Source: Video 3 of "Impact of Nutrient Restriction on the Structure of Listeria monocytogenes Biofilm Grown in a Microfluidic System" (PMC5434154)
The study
The authors grow biofilms of two L. monocytogenes strains (Lm76 and Lm132, from pork slaughterhouses and cutting facilities) in rich medium (BHI) or 10-fold diluted medium (BHI/10), in static plates and in a BioFlux microfluidic system, and compare biofilm structure and live and dead biomass.

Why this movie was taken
It tests the role of extracellular DNA. Biofilms were grown for 24 h at 30°C under flow, then fresh medium containing the DNA-digesting enzyme DNase I (100 µg/ml) was run through at 0.05 Pa for 18 h. Time-lapse phase contrast, no fluorescent marker; grey levels show unstained material. Top section: BHI with DNase I; bottom section: BHI/10 with DNase I. The printed label "DNase treatment" lies in the middle band, which the paper does not describe. There is no untreated control in this movie. The strain, frame interval and scale are not stated for it; playback is 16 frames per second.

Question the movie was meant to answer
Does DNase I change established biofilms under flow, how and when, and does this differ between the two media?

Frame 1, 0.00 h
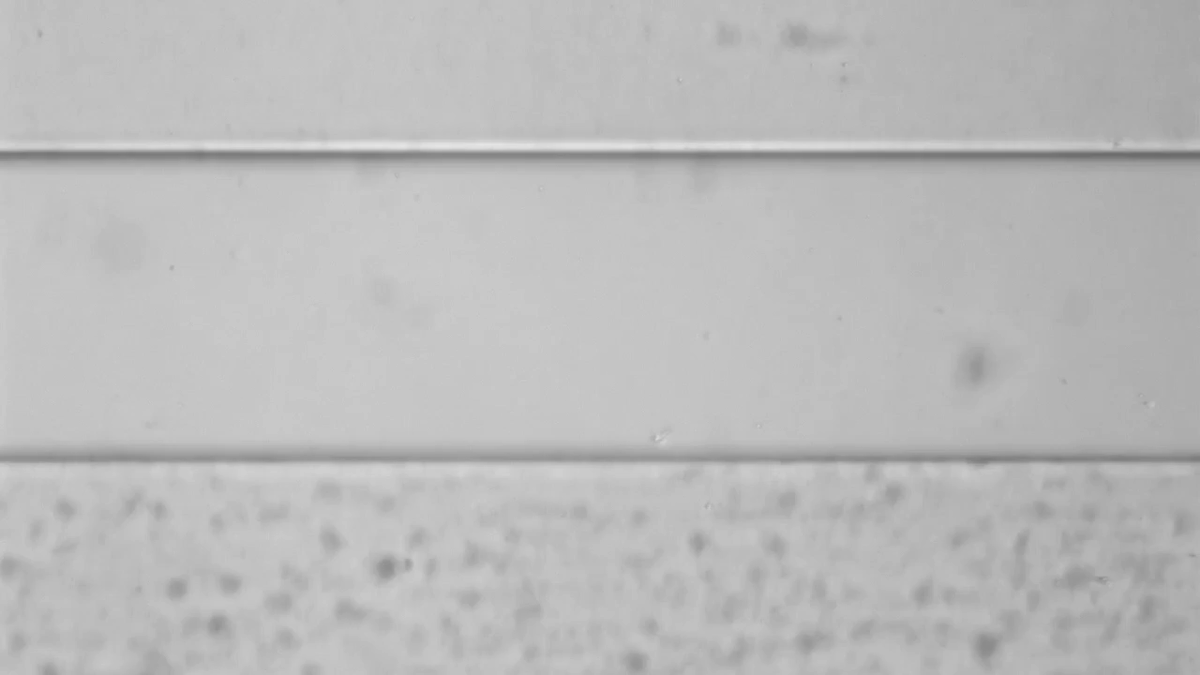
Listeria monocytogenes is a Gram-positive rod that attaches to surfaces, divides, and holds its daughters together in a matrix of proteins, polysaccharides and extracellular DNA, the last probably released mainly by lysing cells. In another strain, established biofilms grown under flow in diluted BHI contained this DNA and came off after DNase I, whereas those in full-strength BHI did not (PMC4686886). Under flow, biomass reflects a balance: growth fed by the passing medium adds cells, while shear strips away any that are poorly anchored. DNase I is meant to cut the DNA strands. If they bear load, clusters should loosen and wash away; if proteins or other polymers carry it, the biofilm should persist or keep growing on the fresh medium.

After 24 h of growth, the two populations already differ. In BHI/10, bacteria have colonised the surface as many small, scattered clusters, seen unstained as dark spots, with fainter material between them in places. In BHI, the visible strip holds only a few dark clumps on a nearly bare surface, so little established biofilm is evident there. Sparse nutrients may favour attachment, but uneven seeding or earlier detachment could also explain this. The middle band has almost no biomass and is probably the wall between channels. Blur hides single cells, so neither chains nor viability can be judged.

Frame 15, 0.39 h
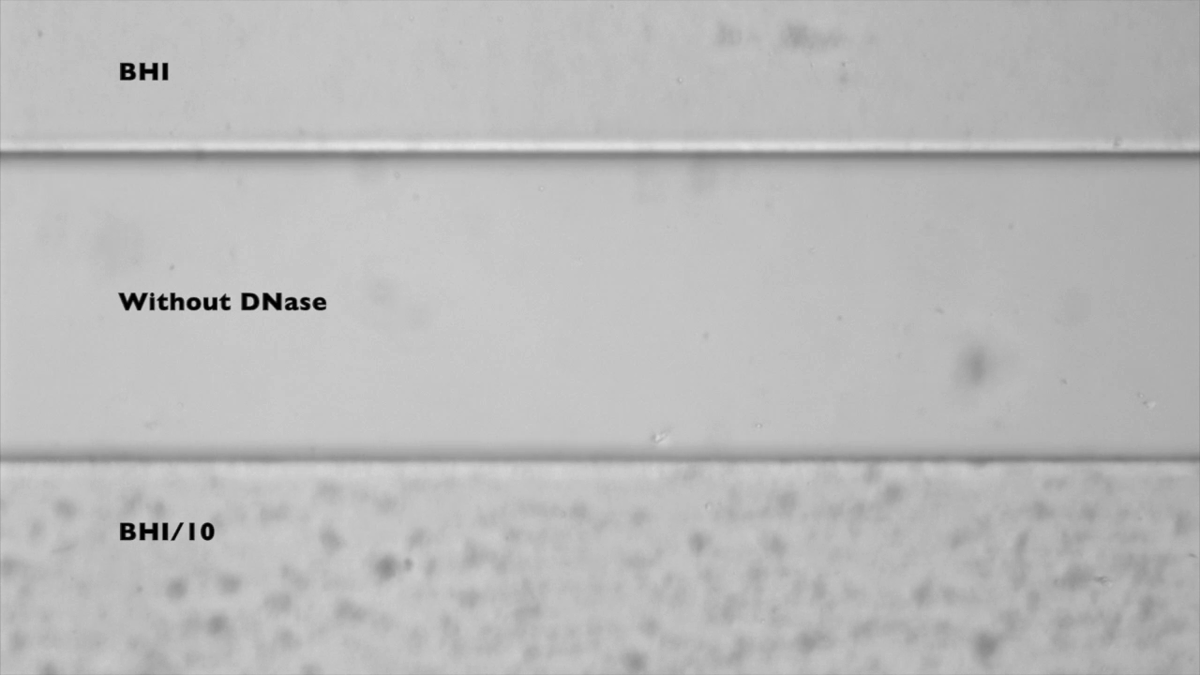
The biofilms show no visible change in either medium. In BHI/10, the same clusters keep their positions and outlines, with none lost or added, and the sparse clumps in BHI also stay put. The label now reads "Without DNase", so this seems to be an untreated stage, although the background describes only DNase in both media. The stability therefore cannot be credited to resistance against DNase.

Apart from the first moments, successive images differ by fresh camera noise, so the clusters are being imaged live and really are not moving. They are anchored well enough to withstand whatever flow is present while their matrix, including any extracellular DNA, is undigested. Little growth would be expected: in rich medium at 30°C, Listeria typically needs about an hour to double, and longer in diluted medium. How strongly the cells adhere cannot be judged until the flow is known.

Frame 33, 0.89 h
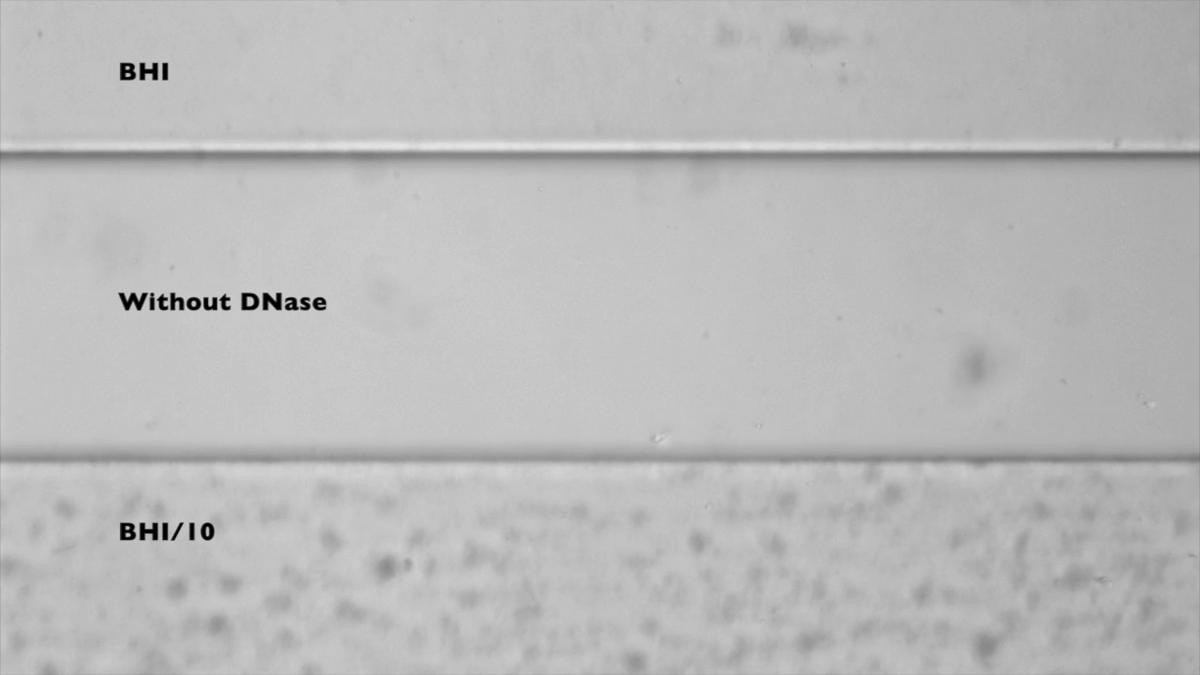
Neither biofilm visibly gains or loses material over this half hour, while the label still reads "Without DNase". In BHI/10 the bacterial clusters keep the same positions, sizes and spacing, and in BHI the few clumps stay attached on an otherwise almost bare surface. No cluster breaks up, and no new cells settle visibly between them.

The absence of growth is now more informative. If the hours are right, nearly an hour has passed, close to one expected doubling in rich medium, so actively dividing cells should have begun to enlarge the BHI clumps. This is not a held image: the noise is fresh in each frame, and the whole view twitches briefly once, with walls and clusters together. The cells may be growing slowly, daughters may be shed as fast as they form, or the real time covered may be shorter than the label suggests. The stage gives a sound starting structure, but with flow unknown it does not prove firm anchoring.

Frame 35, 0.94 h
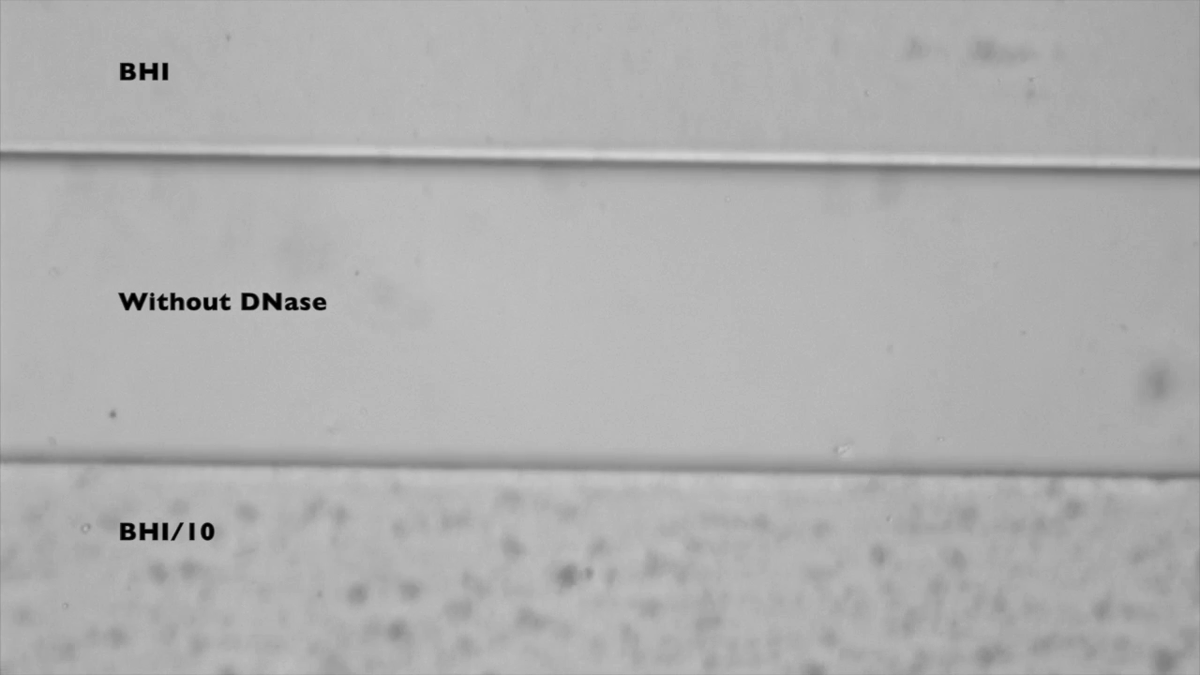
The biofilms in both media stay intact over these three minutes, with no visible detachment or growth. The BHI/10 clusters keep their sizes and spacing relative to one another, and the BHI clumps keep their pattern. All of them have shifted by the same distance, with a slight tilt, along with the channel walls and the marks in the middle band. The view of the plate has therefore moved, and no cluster is sliding or being swept downstream. The newly exposed edge of BHI/10 carries similar clusters, so this colonisation extends beyond the area first seen.

The plate was probably re-seated, perhaps while the medium was being exchanged, although the label still reads "Without DNase". If so, the clusters survived that handling, which suggests at least modest attachment but says nothing yet about extracellular DNA. Later comparisons should follow the same clusters relative to the walls.

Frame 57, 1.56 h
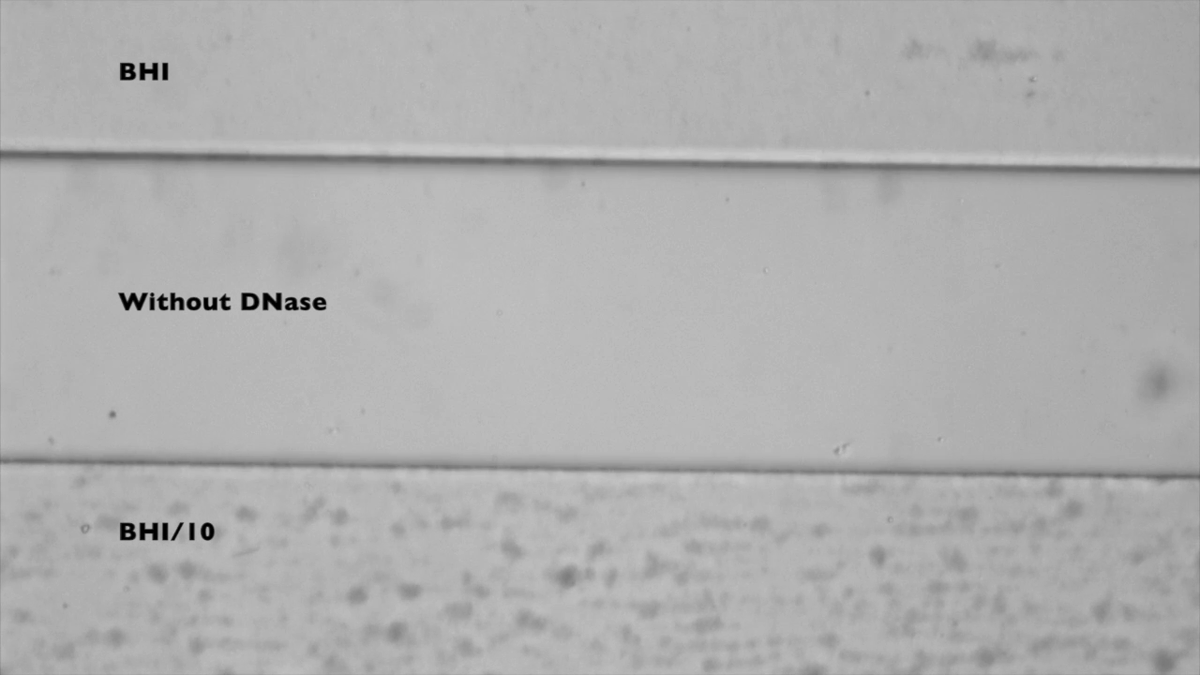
The established biofilms hold their structure in both media, with no clear growth or loss. In BHI/10 each bacterial cluster stays at the same distance from the wall and its neighbours, and in BHI the same few clumps persist on an otherwise nearly bare surface. Their crisper outlines come from focus, because the channel walls and specks in the middle band sharpen too, mostly by 1.25 h.

The sharper view shows how BHI/10 is organised: between the compact clusters, fainter material, probably cells or short chains, forms broken rows parallel to the channel walls. Flow runs along the channel, so shear may have aligned growing chains or redeposited shed cells downstream during the first 24 h. These rows were probably already present but blurred.

With the label still reading "Without DNase", the continued stability suggests attachment with the matrix undigested, but the true elapsed time, and hence the growth rate, remains uncertain.

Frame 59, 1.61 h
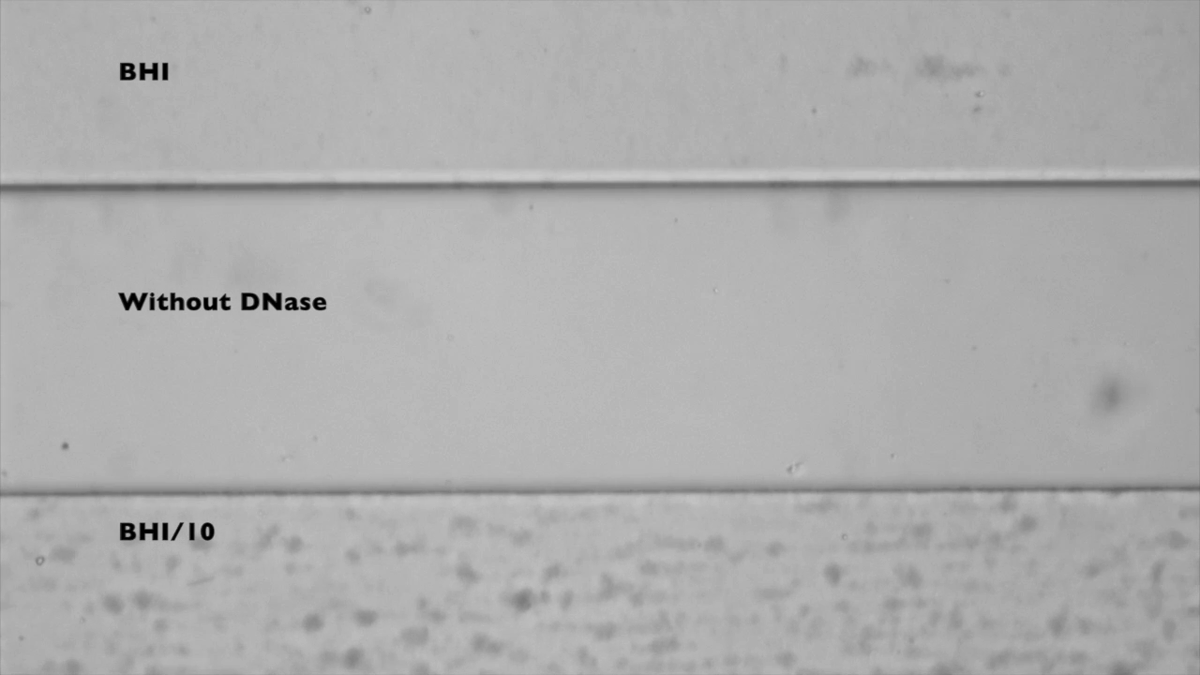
The biofilms come through a second jolt without visible loss: the BHI/10 clusters and the fainter rows between them keep their spacing, and the BHI clumps keep their arrangement. Everything, channel walls included, has shifted and rotated together, so the plate or camera moved, not the bacteria. The slight softening of the BHI/10 rows is probably focus, not thinning of the matrix.

The wider strip of BHI now in view is also nearly bare, so the sparse biofilm there is not confined to the channel edge, though much of the channel may remain unseen. A second jump under the same "Without DNase" label weakens my suggestion that the first marked a medium exchange; repeated plate handling is as likely. The clusters still appear attached with their DNA uncut, but nothing yet tests whether that DNA holds them.

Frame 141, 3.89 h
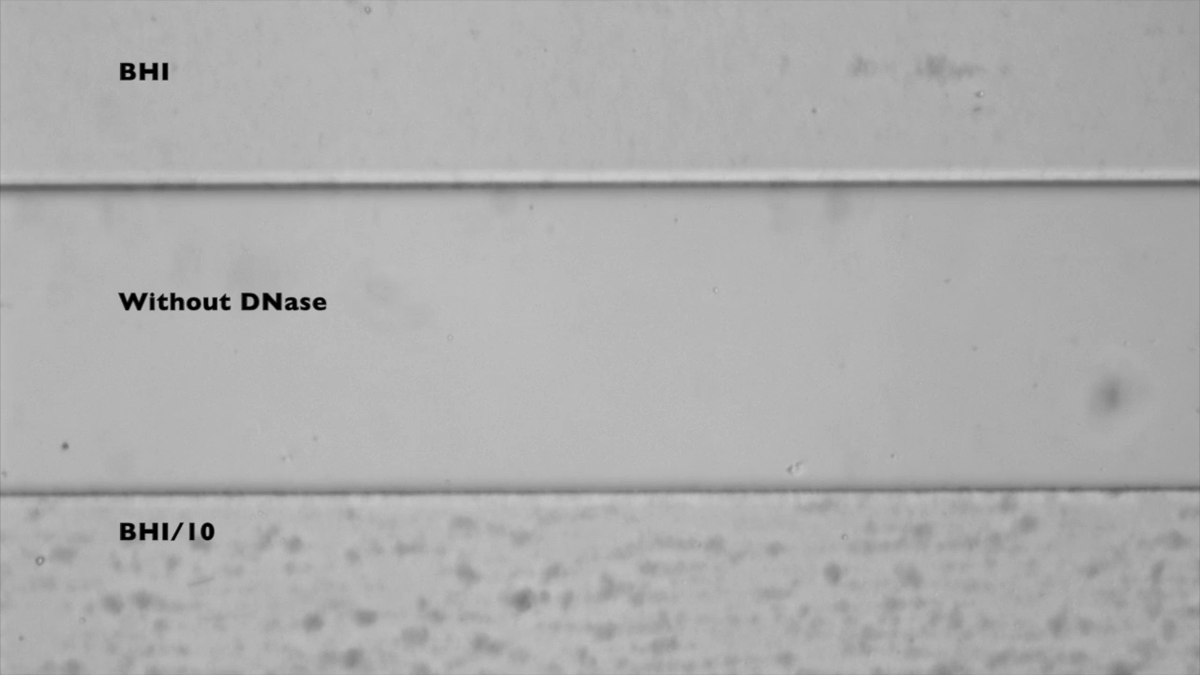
Neither biofilm shows net growth or loss over a nominal 2.3 h, the longest steady stretch so far. In BHI/10 the same clusters and the fainter rows between them keep their positions and sizes. In BHI the few clumps stay attached, and the slightly grainier look of the largest is too small to separate from focus.

The lack of growth is the main puzzle. In rich medium at 30°C, Listeria would typically double about twice in this time, so freely dividing cells that stayed attached should have visibly enlarged the BHI clumps. Either the cells are dividing little, perhaps because they are in stationary phase, cooled or poorly fed, or daughters are washed away as they form, although no cells are seen leaving. The real time covered may also be much shorter than the labels imply. With the enzyme still labelled absent, these frames show that attachment persists without DNase, but not what holds the cells.

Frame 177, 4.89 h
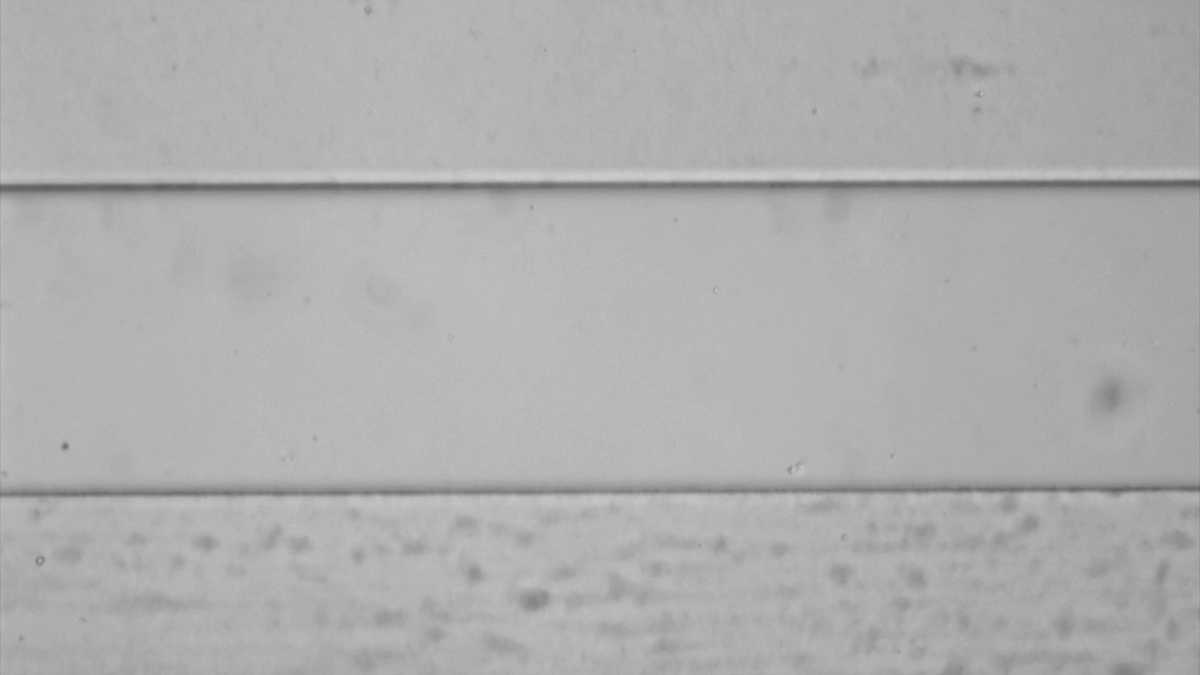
Both biofilms yield to flow in two stages, first bending and then, in BHI/10, detaching. At about 3.94 h, while the label still reads "Without DNase", biomass in both channels steps downstream relative to the unmoving walls and specks: only slightly in BHI/10, least beside the wall, and more in the looser BHI clumps. This looks like flow restarting or strengthening, perhaps as the medium was exchanged, so enzyme could have arrived before the label changed. No cluster is visibly torn off at that step. The BHI/10 clusters then almost hold while the BHI clumps keep creeping.

From about 4.7 h the BHI/10 clusters creep too, and accelerate, fastest far from the wall. By 4.89 h several of these, mostly toward the upstream end, have gone or given way to faint streaks, while near-wall clusters largely remain. The main BHI clump has slid downstream and become more compact.

A delay followed by gathering creep suggests progressive loss of cohesion, as expected if DNase is cutting extracellular DNA, rather than a single surge of shear, although flow clearly supplies the force. The label has just vanished, so the moment of enzyme arrival is not shown.

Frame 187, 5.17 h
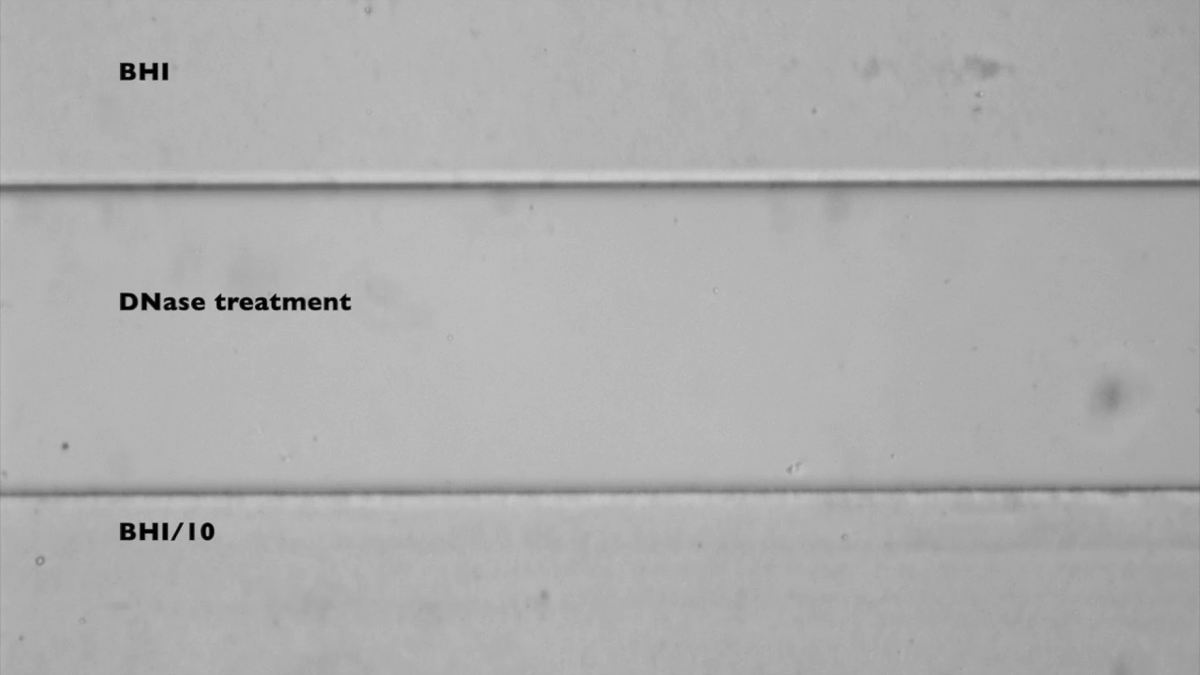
The BHI/10 biofilm now collapses almost completely: over about 17 nominal minutes its clusters and the fainter rows between them leave the surface, except for one small speck near where the largest cluster stood, a trace at the far edge and faint bands. Clearance runs from mid-channel toward the wall, and near the wall it runs in the direction clusters were being pushed, with the downstream group going last. The wall and nearby specks stay put and in focus, so the biomass has really gone.

The "DNase treatment" label appears during this loss, so cutting of extracellular DNA probably cost the clusters their cohesion and anchorage, and flow carried them off. In another strain, diluted-medium biofilms were likewise almost completely removed when flow resumed after DNase (PMC4686886). In a companion movie of this study, an untreated BHI/10 channel kept its clusters through the treatment period while its DNase-treated neighbour lost them, which makes shear alone unlikely, though flow here may differ.

In BHI, the clumps persist, the main one creeping downstream and becoming more compact. Their matrix may depend less on DNA, but so few clumps are weak evidence. Detachment also says nothing about killing.

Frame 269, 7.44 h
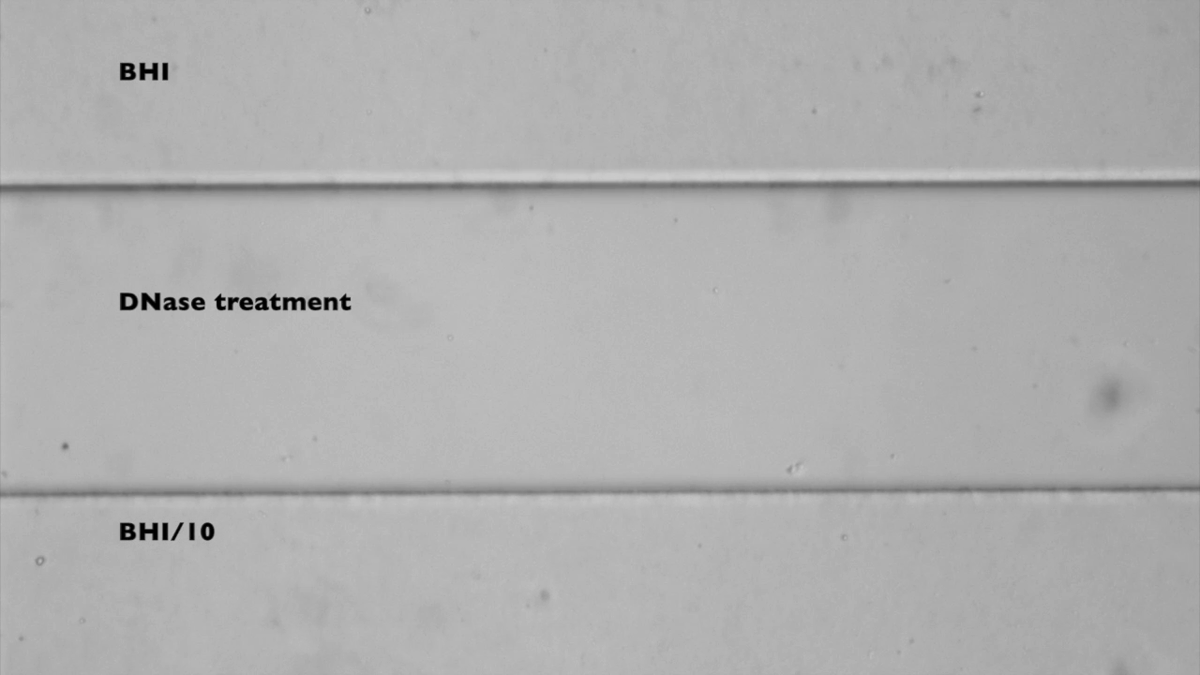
The BHI clumps now come apart one after the other, later than those in BHI/10. The main clump creeps downstream, breaks into a row of pieces that stream away from about 5.4 h, and is mostly gone by 6.0 h. The smaller clump upstream holds on longer, then slides from about 6.2 h and spreads out by 7.4 h near where the main clump stood. The walls and nearby specks do not move. The small, faint groups left there are therefore largely its fragments, and a few compact aggregates also flash past, probably biofilm detached upstream.

Creep, acceleration and break-up repeat the BHI/10 sequence more slowly, so loss was delayed, not avoided. DNase may have cut strands linking the cells. However, in another strain, established full-strength BHI biofilms were unaffected by DNase under flow (PMC4686886), so sustained shear on weakly held clumps is a serious alternative.

In BHI/10 the last faint bands clear by 5.56 h, and the surface then stays bare, apart from an unmoving speck that is probably debris. For nearly two nominal hours no clusters re-form, so any cells left or arriving are not visibly rebuilding biofilm under enzyme and flow.

